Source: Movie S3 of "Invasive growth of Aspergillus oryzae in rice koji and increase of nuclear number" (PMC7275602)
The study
Rice koji is a solid culture of the filamentous fungus A. oryzae on steamed rice grains, used in sake brewing. The authors image where the fungus grows in koji made from sake rice or eating rice, polished to different degrees.

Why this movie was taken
It is the live-imaging part, one of two movies comparing polishing rates. This one is koji "Y50": Yamada-nishiki sake rice polished to 50%. Conidia (spores) of a strain expressing histone H2B-GFP were put on the rice surface, the koji was incubated for 7 h, and a cross section was then filmed by fluorescence microscopy, with the stage at 30 °C. Green (EGFP) is the fungus; red is rice cells (the printed label indicates a transmitted-light DIC channel). Single panel; each frame is a merged Z-stack, about 10 min apart. The printed clock runs from 0 to about 14 h 10 min of imaging. Scale bar 100 µm.

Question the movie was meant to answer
Where, when and in what directions does the fungus grow relative to the grain surface and the rice cells?

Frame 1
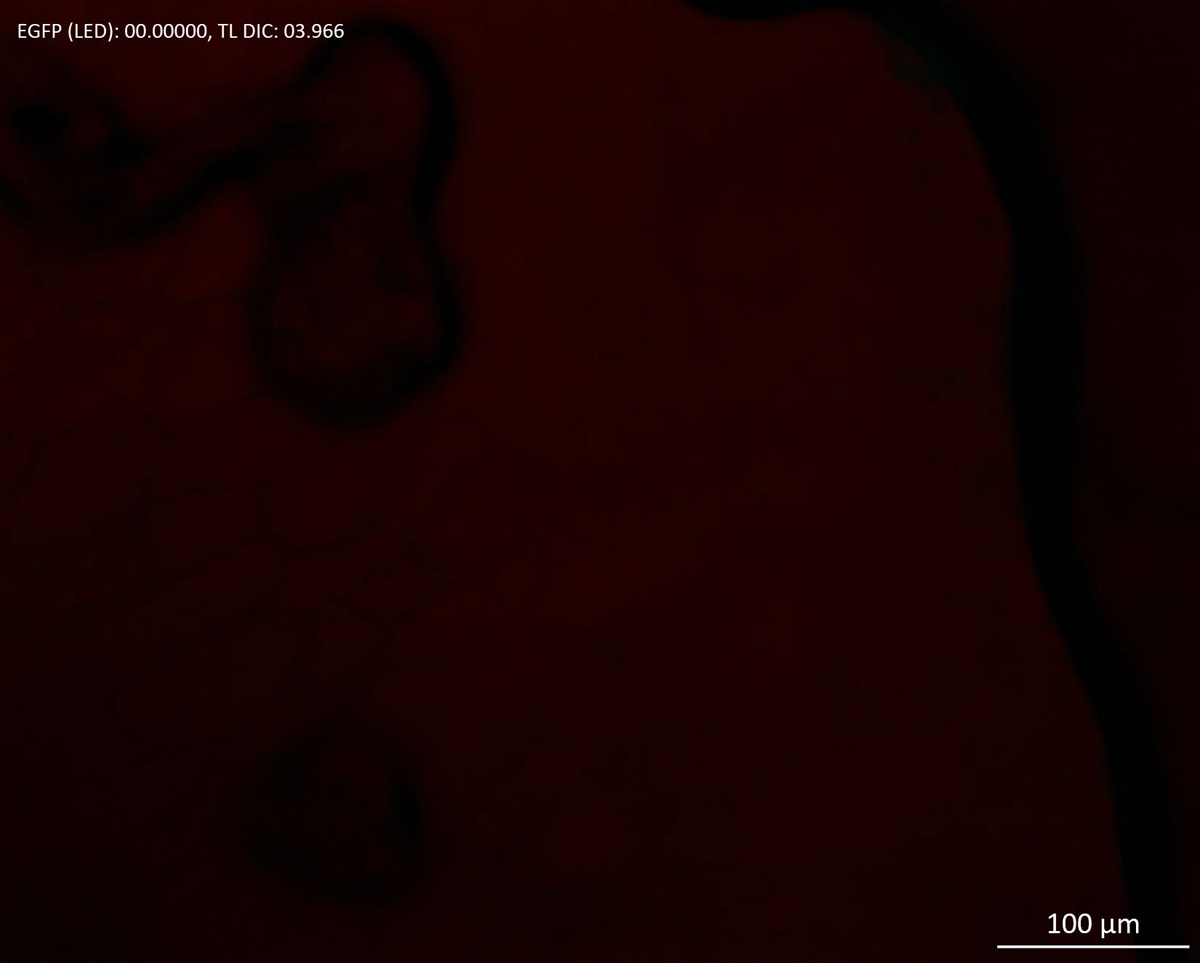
The system is a mould about to colonise a cooked grain. *A. oryzae* conidia are dormant, multinucleate spores. On warm, moist rice they swell, germinate and extend hyphae at their tips, while nuclei divide and move up behind. Other work shows that hyphae secrete amylases and proteases, so growth and digestion of the rice advance together. Polishing to 50% has removed the bran, aleurone and outer endosperm, and steaming has gelatinised the starch, leaving starchy endosperm cells bounded by thin walls. H2B-GFP marks fungal nuclei, so the signal maps where nuclei have travelled, with hyphal tips probably somewhat ahead. The experiment asks whether hyphae spread over the surface, outward into the air, or inward, and whether they follow cell walls, cracks or neither.

After 7 h of koji incubation, the fungus has not visibly invaded this section. Only a faint H2B-GFP haze lies along the grain margin, strongest on one shoulder, and I can resolve neither individual nuclei nor hyphae. Small round bodies a few micrometres across sit near that edge; they could be conidia, but starch granules or bubbles would look similar. Deeper in, endosperm cell outlines persist, and dark-rimmed hollows, probably cracks or air pockets, offer possible routes for later growth.

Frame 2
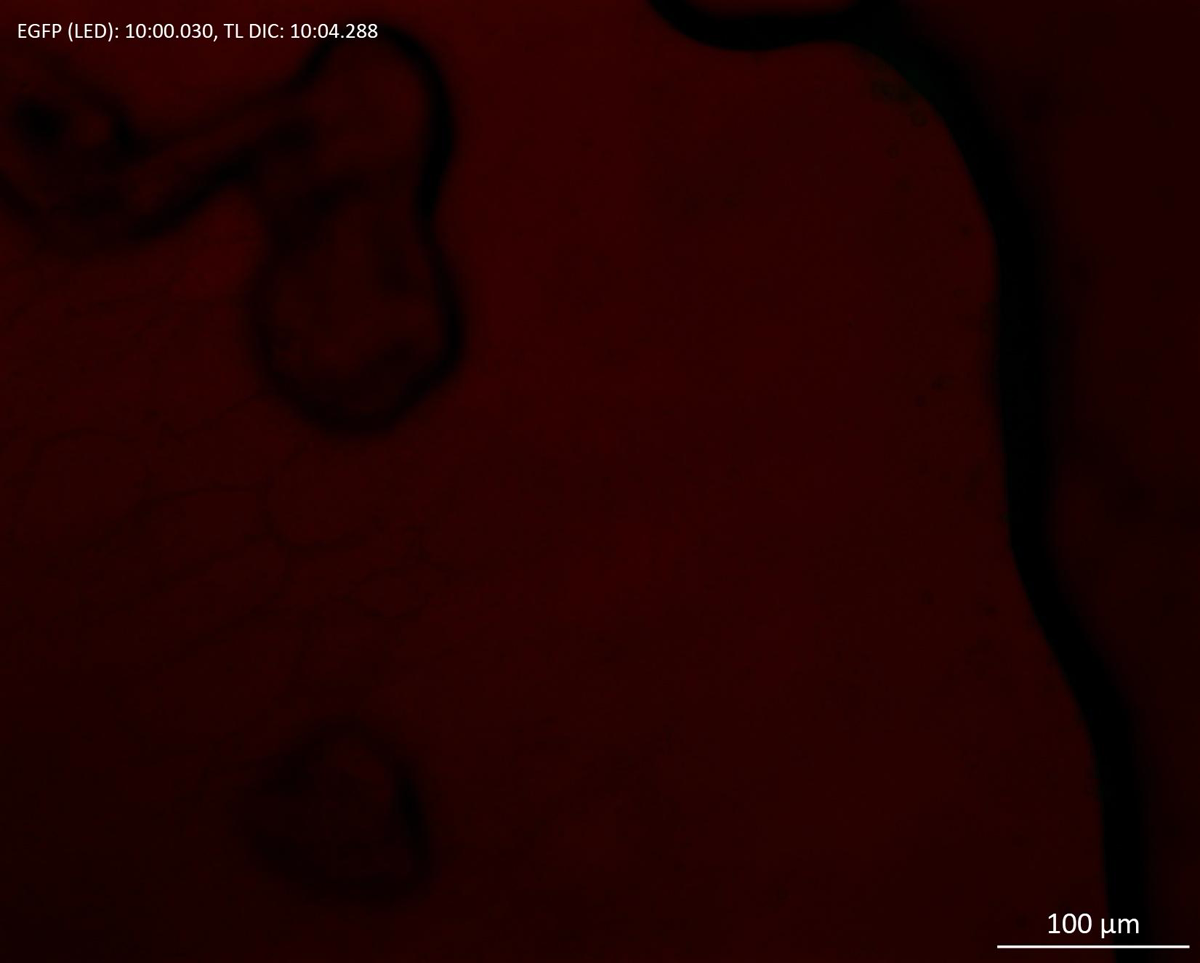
The fungus shows no resolvable growth over these 10 minutes. H2B-GFP remains a faint haze on the same shoulder of the grain, with no separate nuclei and no file of nuclei leading inward or outward. The conidia are probably still swelling or just germinating, when nuclei divide inside the spore or a short germ tube and little reporter has accumulated; hyphae outside the imaged depth would also be missed.

The rice itself moved. Its margin drew inward by roughly 5–10 µm, more at the upper shoulder, while the inner hollows and endosperm cell outlines stayed nearly in place, so the outer tissue deformed rather than the whole section drifting. The small round bodies kept their arrangement and travelled with the margin, suggesting that they are held in or on the gelatinised starch. Water loss or settling of the cut, soft endosperm at 30 °C is the likeliest cause; fungal digestion seems unlikely with so little signal.

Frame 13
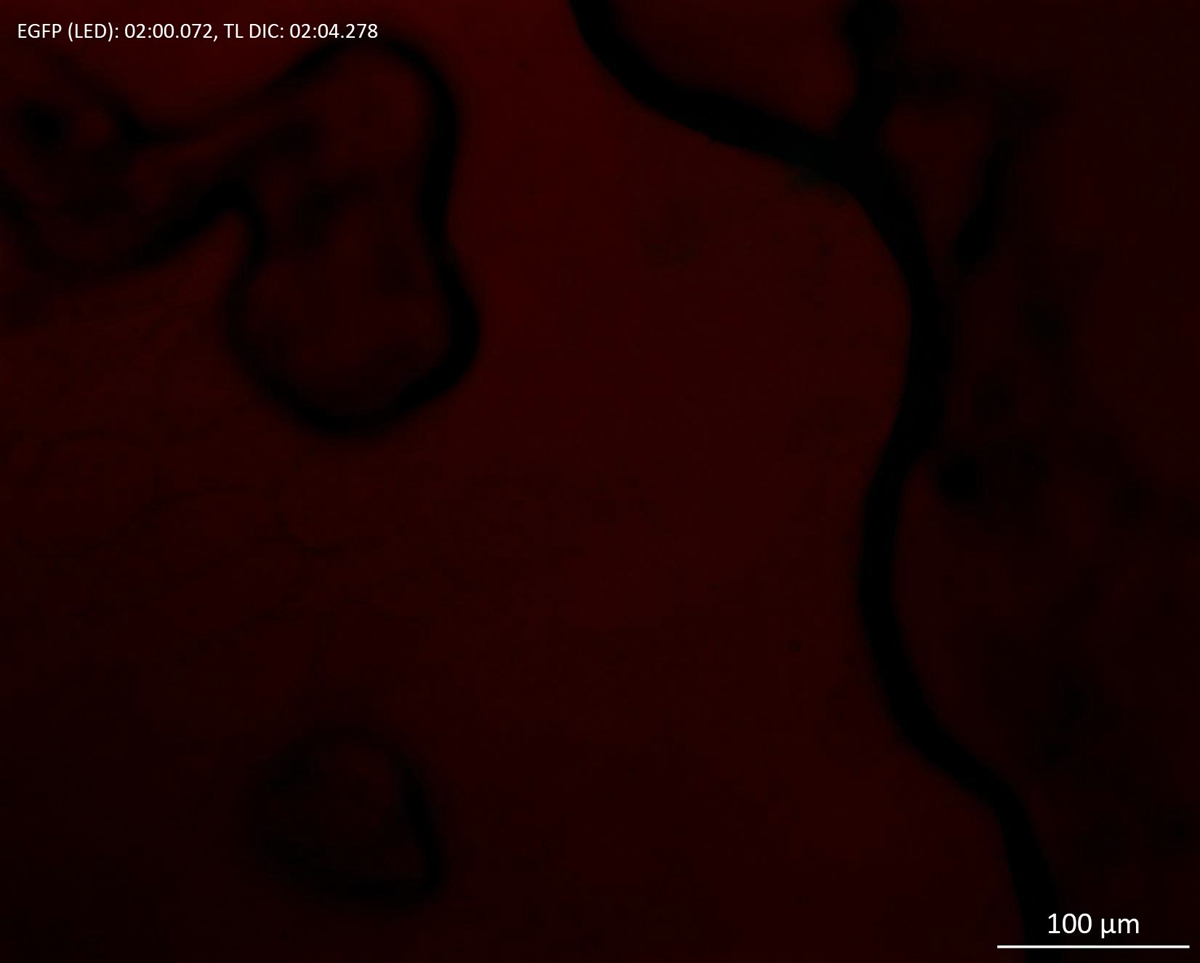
The grain is still reshaping much faster than the fungus is growing. Over this 1 h 50 min the rice margin retreated about 45-50 µm at the shoulder and nearly 90 µm lower down, where it became concave. The shoulder slowed after the first 50 minutes, while the lower flank kept its pace for about 1 h 30 min before slowing. The small round bodies travelled with it, so the outer endosperm itself contracted. The inner hollows stayed nearly in place, though the large one widened slightly. A slowing, inward pull that is largest where no fungus shows fits gelatinised starch losing water until it stiffens, better than softening by amylase.

*A. oryzae*, about 9 h after inoculation, still shows only a faint H2B-GFP haze on the shoulder, carried along with the surface, and a second, fainter patch some 60 µm inside the margin over a few small dark bodies. That patch is probably another group of conidia, perhaps lying on the cut face. I see no separate nuclei or inward file of them, consistent with early germination or growth out of focus. The dark branched strands that appeared outside the margin lack clear H2B-GFP and are wider than typical hyphae; they are probably liquid or air boundaries left by drying.

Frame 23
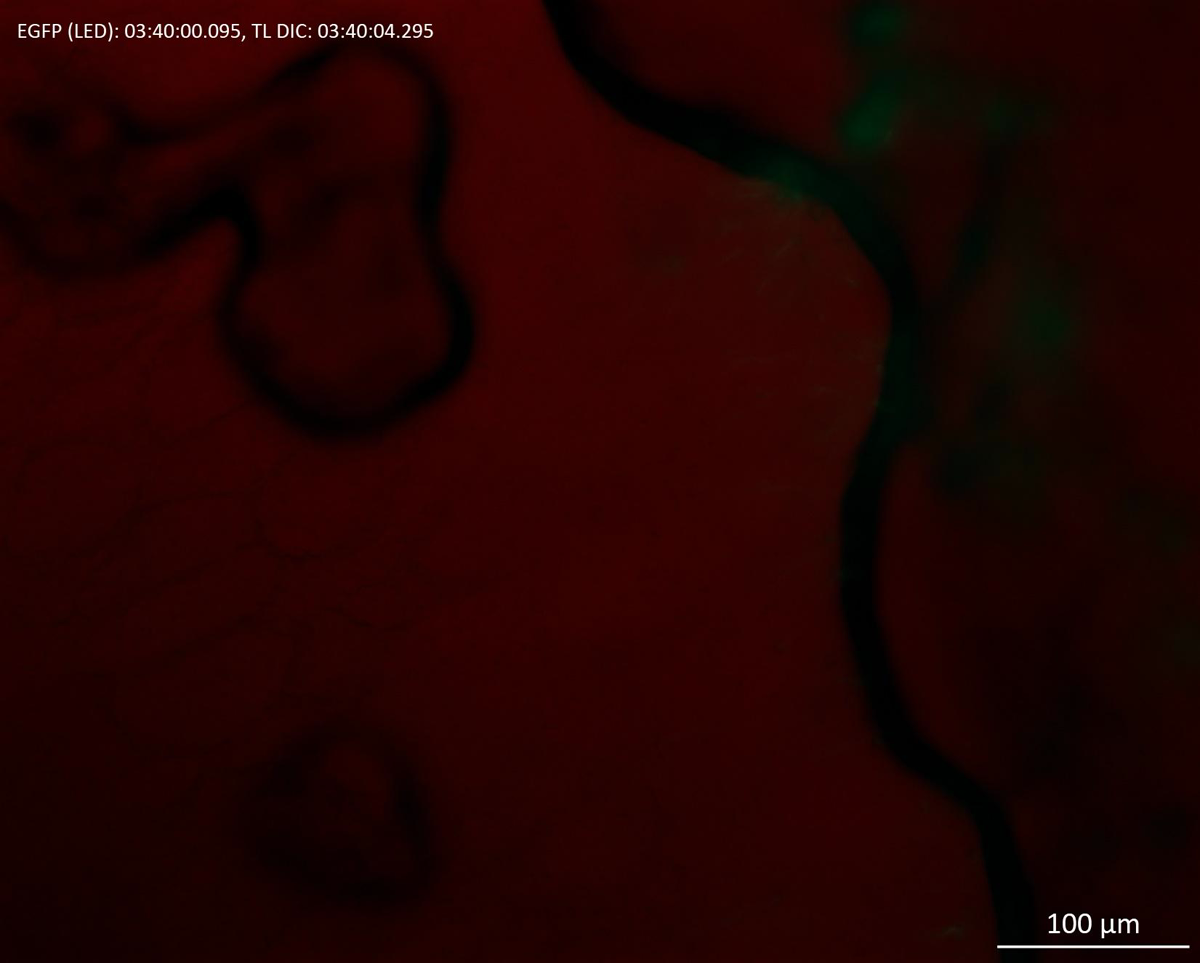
*A. oryzae* has begun invading the grain, about 10.7 h after inoculation. H2B-GFP brightens on the shoulder from about 2 h 30 min, and by about 3 h fine labelled streaks fan out beneath the surface. They now point inward and reach about 65 µm beneath the shoulder; a very faint thread lower down lies about 90 µm inside. They are probably hyphae carrying nuclei inward, although stretched or blurred nuclei cannot be separated from reporter in the cytoplasm. Newly accumulated reporter could make the advance look sudden.

The fungus enters at many separate sites. Short streaks start from small labelled points spaced along the flank down to the lowest margin, far fewer than under the shoulder, probably reflecting where spores landed. Another cluster starts at the faint patch inside the margin, so some conidia may have germinated on the cut face.

Outside the grain, out-of-focus fungus brightens over the same period, from about 2 h 20 min. One patch lies on a strand I called a liquid or air boundary, so at least that strand probably holds fungus.

The streaks do not visibly track the large hollows, and cell walls are too faint here to judge. The margin retreats only another 10-15 µm, continuing the slowing contraction.

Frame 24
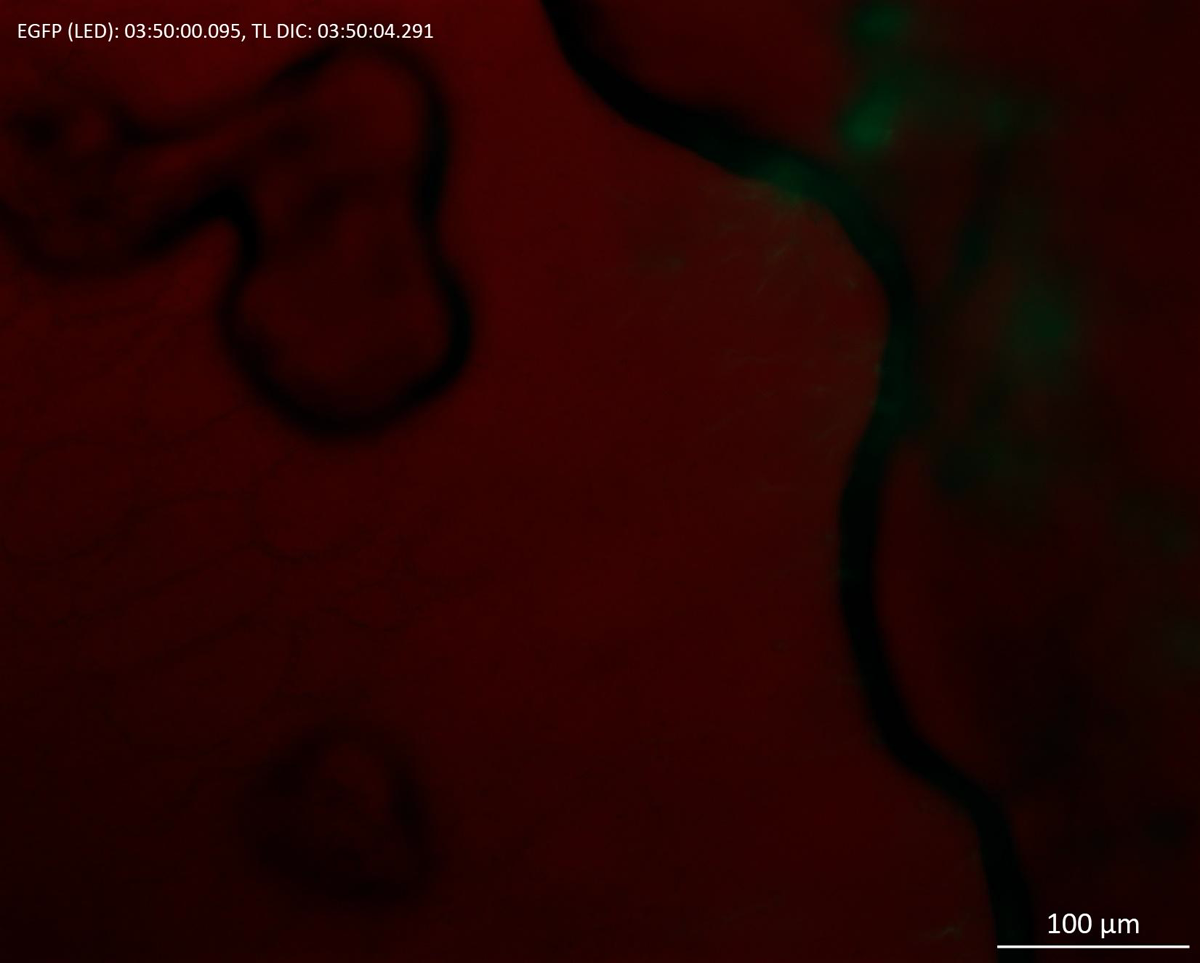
*A. oryzae* continues its early invasion beneath the surface, and one hypha now shows measurable advance. The faint thread below the flank lengthens inward by roughly 20 µm, and its end lies about 115 µm from the nearest margin, the deepest label so far. Some 1-2 µm/min is plausible for a hypha extending at its tip with nuclei following, although the thread is so faint that rising reporter could exaggerate the step. Label is missing between this thread and the margin, so its older part probably runs out of focus.

Beneath the shoulder the H2B-GFP streaks keep their positions and inward slant and become more distinct, including one oblique streak just below the brightest patch that seems to continue 10-20 µm deeper. Along the lower flank the separate entry points keep their short streaks.

The rice margin moves by only 1-2 µm, so tissue contraction cannot have produced the lengthening. Its near standstill fits gelatinised starch that has largely finished settling or drying. The fungal patches outside the grain hold their places while brightening, with no clear outward spread.

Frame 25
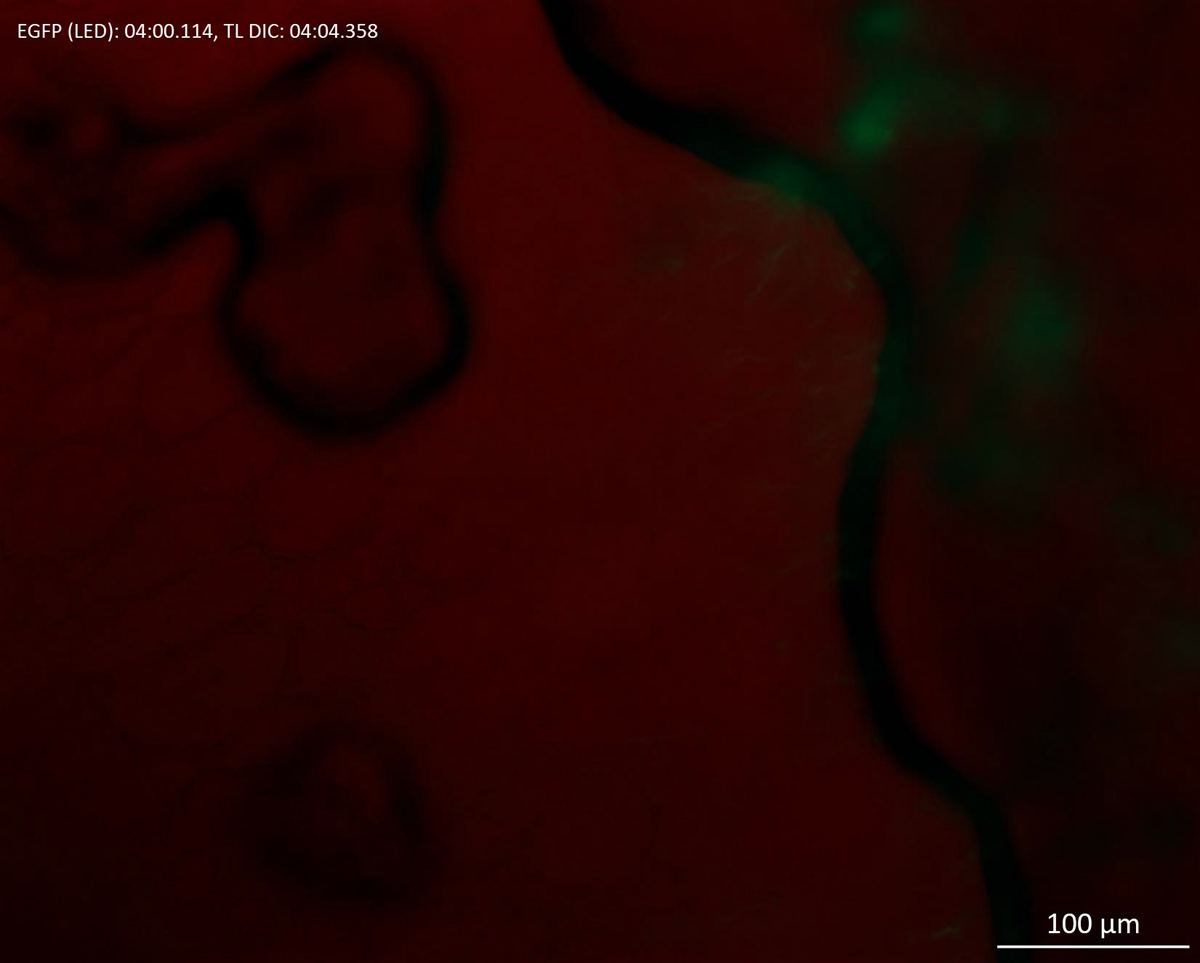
*A. oryzae* keeps building its network beneath the surface while its few leading hyphae move deeper. Under the shoulder, H2B-GFP streaks become more distinct and seem more numerous. The oblique streak I followed last time reaches perhaps another 5-10 µm inward, and the deep thread below the flank gains about 10 µm, ending about 125 µm from the nearest margin. Repeated steps in the same direction at about 1 µm/min, with the margin almost still, strengthen the case for tip growth with nuclei following, though rising reporter could still exaggerate it.

Fine streaks also stand out along the flank below the shoulder, many roughly perpendicular to the surface, suggesting that hyphae enter side by side from several sites. They cross smooth endosperm with no visible crack to guide them, but cell walls there cannot be resolved.

A small labelled tuft inside the lowest margin brightens in place, so that stretch is colonised too, only more sparsely. Fungus outside the grain also brightens in place.

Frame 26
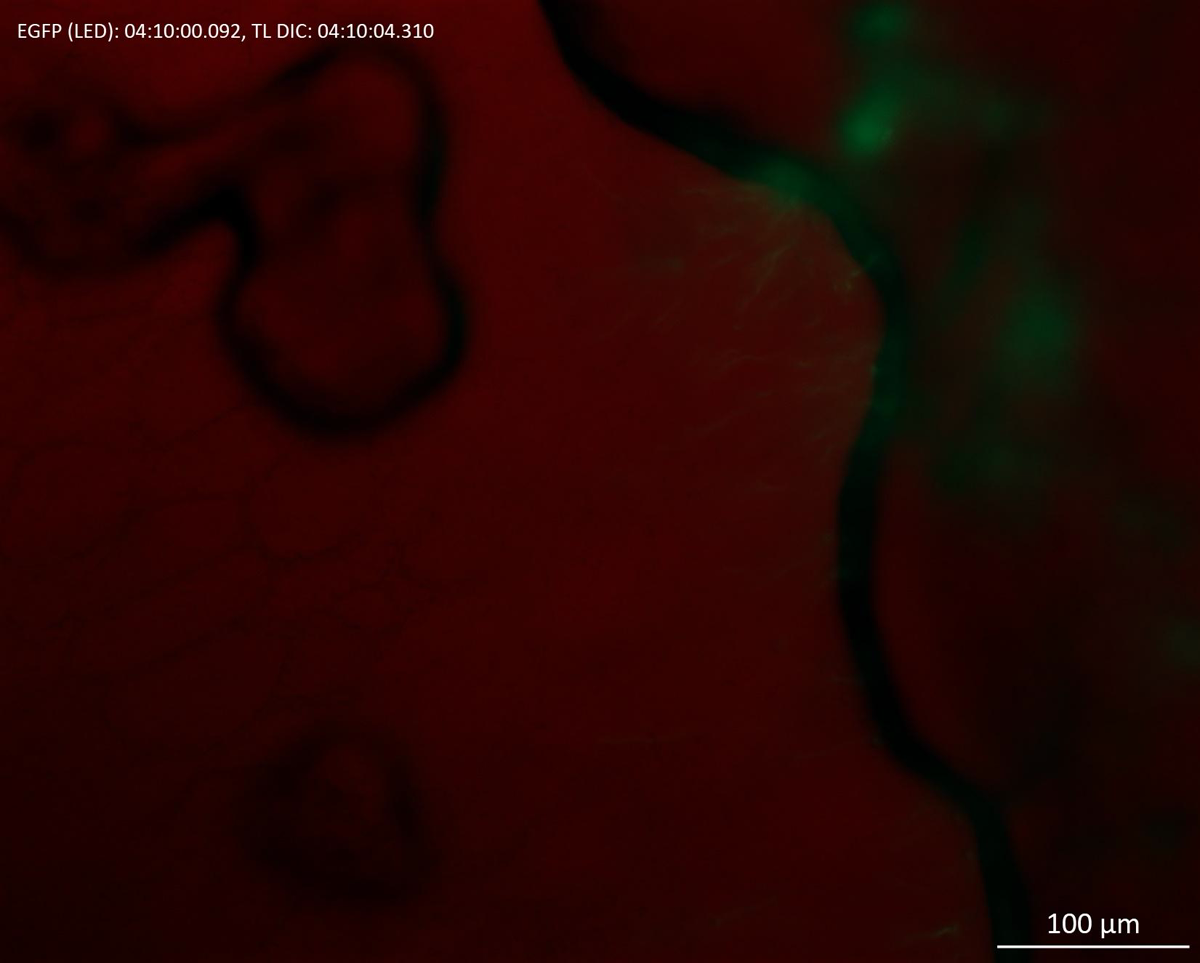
*A. oryzae* continues to fill in the endosperm just beneath the shoulder while its leading hyphae keep extending. The deep thread below the flank gains about another 13 µm and ends about 135 µm from the nearest margin. With the two steps before it, this makes a steady advance of about 1.3 µm/min, so tip growth with nuclei following is now the best reading. Other faint threads beneath the shoulder also reach well beyond 100 µm.

Nearer the surface, H2B-GFP streaks are slightly clearer, and the oblique one may reach another 5 µm or so inward, close to the limit of what I can resolve. At the bend of the shoulder, a short labelled thread now shows more distinctly running from the margin into the rice. It was already faintly present, so this is probably a hypha accumulating nuclei or reporter, or coming into better focus, rather than a new entry.

The fungus outside the grain holds its place. The margin is nearly still, drawing in by only 1-2 µm beside the shoulder, far less than the advance of the leading hypha.

